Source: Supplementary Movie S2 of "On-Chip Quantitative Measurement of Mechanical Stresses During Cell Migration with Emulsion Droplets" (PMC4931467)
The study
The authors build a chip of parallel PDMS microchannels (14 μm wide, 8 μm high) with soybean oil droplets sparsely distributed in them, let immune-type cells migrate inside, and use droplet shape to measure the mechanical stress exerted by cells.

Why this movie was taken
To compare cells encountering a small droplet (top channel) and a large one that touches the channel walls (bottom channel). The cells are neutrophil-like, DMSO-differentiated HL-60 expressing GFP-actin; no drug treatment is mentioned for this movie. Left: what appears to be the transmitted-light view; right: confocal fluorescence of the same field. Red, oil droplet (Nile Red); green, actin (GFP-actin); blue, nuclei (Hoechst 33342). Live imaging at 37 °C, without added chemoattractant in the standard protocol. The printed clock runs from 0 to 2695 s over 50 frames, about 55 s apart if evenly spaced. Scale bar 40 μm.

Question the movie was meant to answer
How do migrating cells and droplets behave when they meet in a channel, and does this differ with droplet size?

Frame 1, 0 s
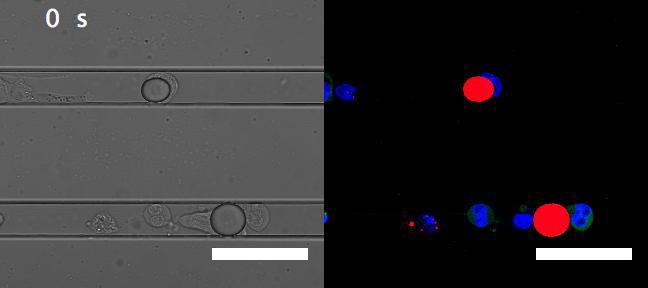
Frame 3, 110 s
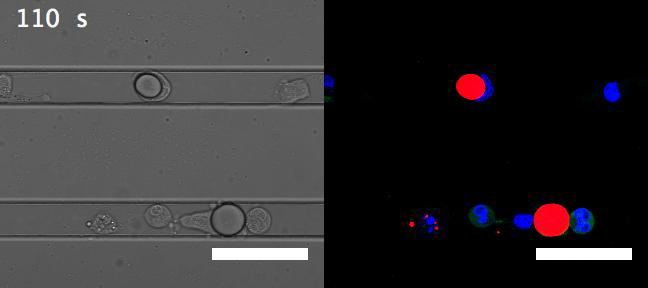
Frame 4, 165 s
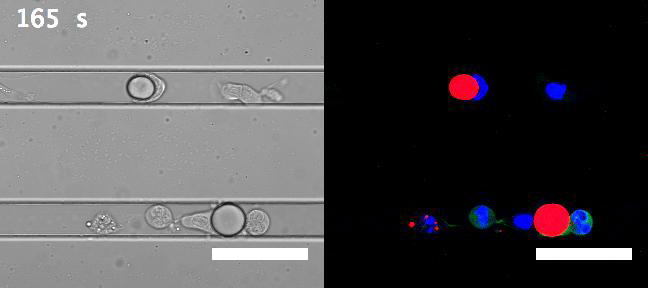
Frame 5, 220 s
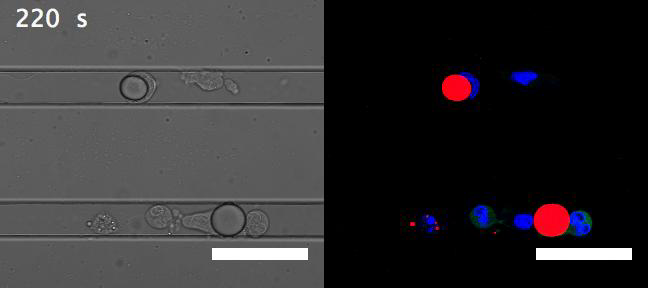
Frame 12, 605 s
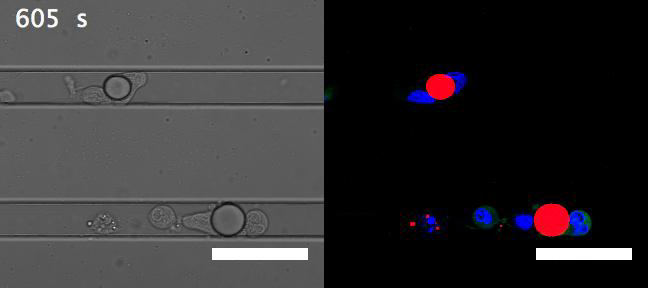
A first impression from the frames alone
The 'pushed' small droplet is stretched along the push direction, suggesting side squeeze or traction rather than a simple axial push. Seen: with a nucleus cupping its rear (frames 1-5), the droplet is about 1.15-1.2 times longer along the channel. It becomes rounder when the nucleus sits squarely behind it (frames 24-27), and is close to circular once no cell touches it (frames 40-42), which gives an internal near-zero reference. Established: a purely axial push on a drop free of the side walls should shorten it along that axis or flatten its rear. Inference: cell sheets too dim to see may grip the flanks and squeeze laterally, or the cell may adhere and pull. The earlier reading of strain plus travel as simple pushing is therefore incomplete, and the sign of the stress may be anisotropic.

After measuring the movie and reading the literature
Carried oil droplet lengthens when a cell cups it
One small oil droplet carried along a channel by an immune-type cell stayed stretched lengthwise in all 30 frames with a cell behind it and became nearly round once the cell had gone, which a plain push from behind does not explain, though whether the cause is a sideways squeeze or a pull is untested.

A small oil droplet in a 14 µm channel is carried left with a cell cupped on its trailing side. A plain push from behind should flatten the rear and shorten the droplet along the channel. The first reader noticed the opposite.

For this one droplet the observation holds. Ellipticity along the channel averages 0.132 in frames 1-5, 0.087 in frames 24-27 and 0.034 once no cell touches it. All 30 frames with a cell at the rear exceed the highest of 5 cell-free frames. Transmitted light gives the same ordering. Motion is not the cause: the free droplet moves faster and is round, and elongation does not follow speed. The rounding when the nucleus is squarely behind is only modest.

A plain push is contradicted as the cause of the shape. A synthetic disc flattened at its rear gives negative ellipticity, whereas the droplet is positive in 30 of 30 frames with no measurable rear flattening.

What does lengthen it is not settled. The decisive tests, three-dimensional imaging and adhesion controls, cannot be run here. Sideways squeeze between cell and wall is my best guess, at about 50%. Cell outlines are visible beside the droplet, and gap contrast is raised in 12 of 12 measurable rear-cell frames against 0 of 4 cell-free frames. Both large droplets, here and in Movie S1, lengthen when nuclei lie on their flanks. But within this droplet's 30 rear-cell frames flank nuclear coverage does not predict elongation (r=0.18, p=0.37), while rear coverage does weakly (r=0.39, p=0.03). Frames 33-35, with a cell at front and flank, are nearly round. So the nucleus on the flank is not the driver here; cytoplasmic squeeze, wedging at the rear, or a rearward pull remain possible.

The paper shows this droplet in Fig. 2A but reports only that small droplets are displaced. Figs 4 and 7 report flank flattening and a circular resting shape for large pinned droplets, so the general mechanism is already there. Phagocytic cups lengthen soft beads by 4-7% along the cup axis, with the same open question between squeeze and pull. This is a new instance of a known kind, in one droplet, unreplicated. Its use is as a caution: the shape of a carried droplet should not be read as propulsive force.

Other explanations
1. Adhesion or traction by the cup, adding axial tension: about 22%. For: within frames 1-30 D1 follows rear nuclear coverage (r=0.39, p=0.03, uncorrected) and not flank coverage; a tapering rear tail in frames 24-27. Against: elongation is lower in those tail frames; the single-cell subset shows no rear relation (r=0.16, p=0.80); no pointed rear end. Adhesion untested.
2. Nucleus wedged at the rear shoulders between droplet and wall: about 18%. For: the same rear correlation. Against: the tilt of the long axis does not oppose the nucleus (D2 against nuclear quadrupole, Spearman 0.26-0.38, wrong sign).
3. Flow, scan skew or channel geometry: about 3%. Against: the faster free droplet in the same channel is round; no speed relation; the paper's simulated 12 µm droplet is round in top view.
4. Focus or vertical flattening: about 5% as main cause. Ring radius 12.78 attached, 12.51 free, but 12.8 in the round frames 35-36.
5. Simple axial push as cause of the shape: about 2%; opposite sign in 30 of 30 frames. It may still move the droplet.

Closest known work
Nearest: PMC6946705 (opened, passages): phagocytic cup compresses a soft bead in a ring with 6-7% elongation normal to the ring; says squeeze and axial tension are hard to separate from shape, and force analysis found pulling too. PMC8585483 (opened, passages): macrophages elongate targets 4±1% along the phagocytic axis, attributed to orthogonal constriction. Same sign and same ambiguity; they differ in cell, antibody-coated gel particle, no channel.
PMC4931467 (source, opened): squeeze of a pinned droplet between passing cell and wall.
PMC12325631 (opened, passages): droplet elongation as stress axis in tissue. PMC12140350 (opened, passages): neutrophils deform a liquid interface, no free droplet.
Left as new: lengthening of one small uncoated droplet while a neutrophil-like cell carries it.

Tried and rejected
Against my reading: no flank correlation within rear-cell frames; no flank or rear correlation in single-cell frames; rear correlation r=0.39, p=0.03 favours rivals (all); frames 33-35 round with a cell on front and flank; tilt unrelated to nuclear compression; rear nuclear coverage over the whole movie correlates at least as well as flank (r=0.61, p=0.048).
Discarded measurements: texture map (contaminated by the droplet and compression); transmitted-light third harmonic (edge finder caught the walls); frame 31 ring fit; Movie S3 ring and threshold fits; one syntax error. A check regression errors ignore time correlation. Circular-shift p values are uncorrected for multiple tests; those in a check are one-sided, in a check two-sided.

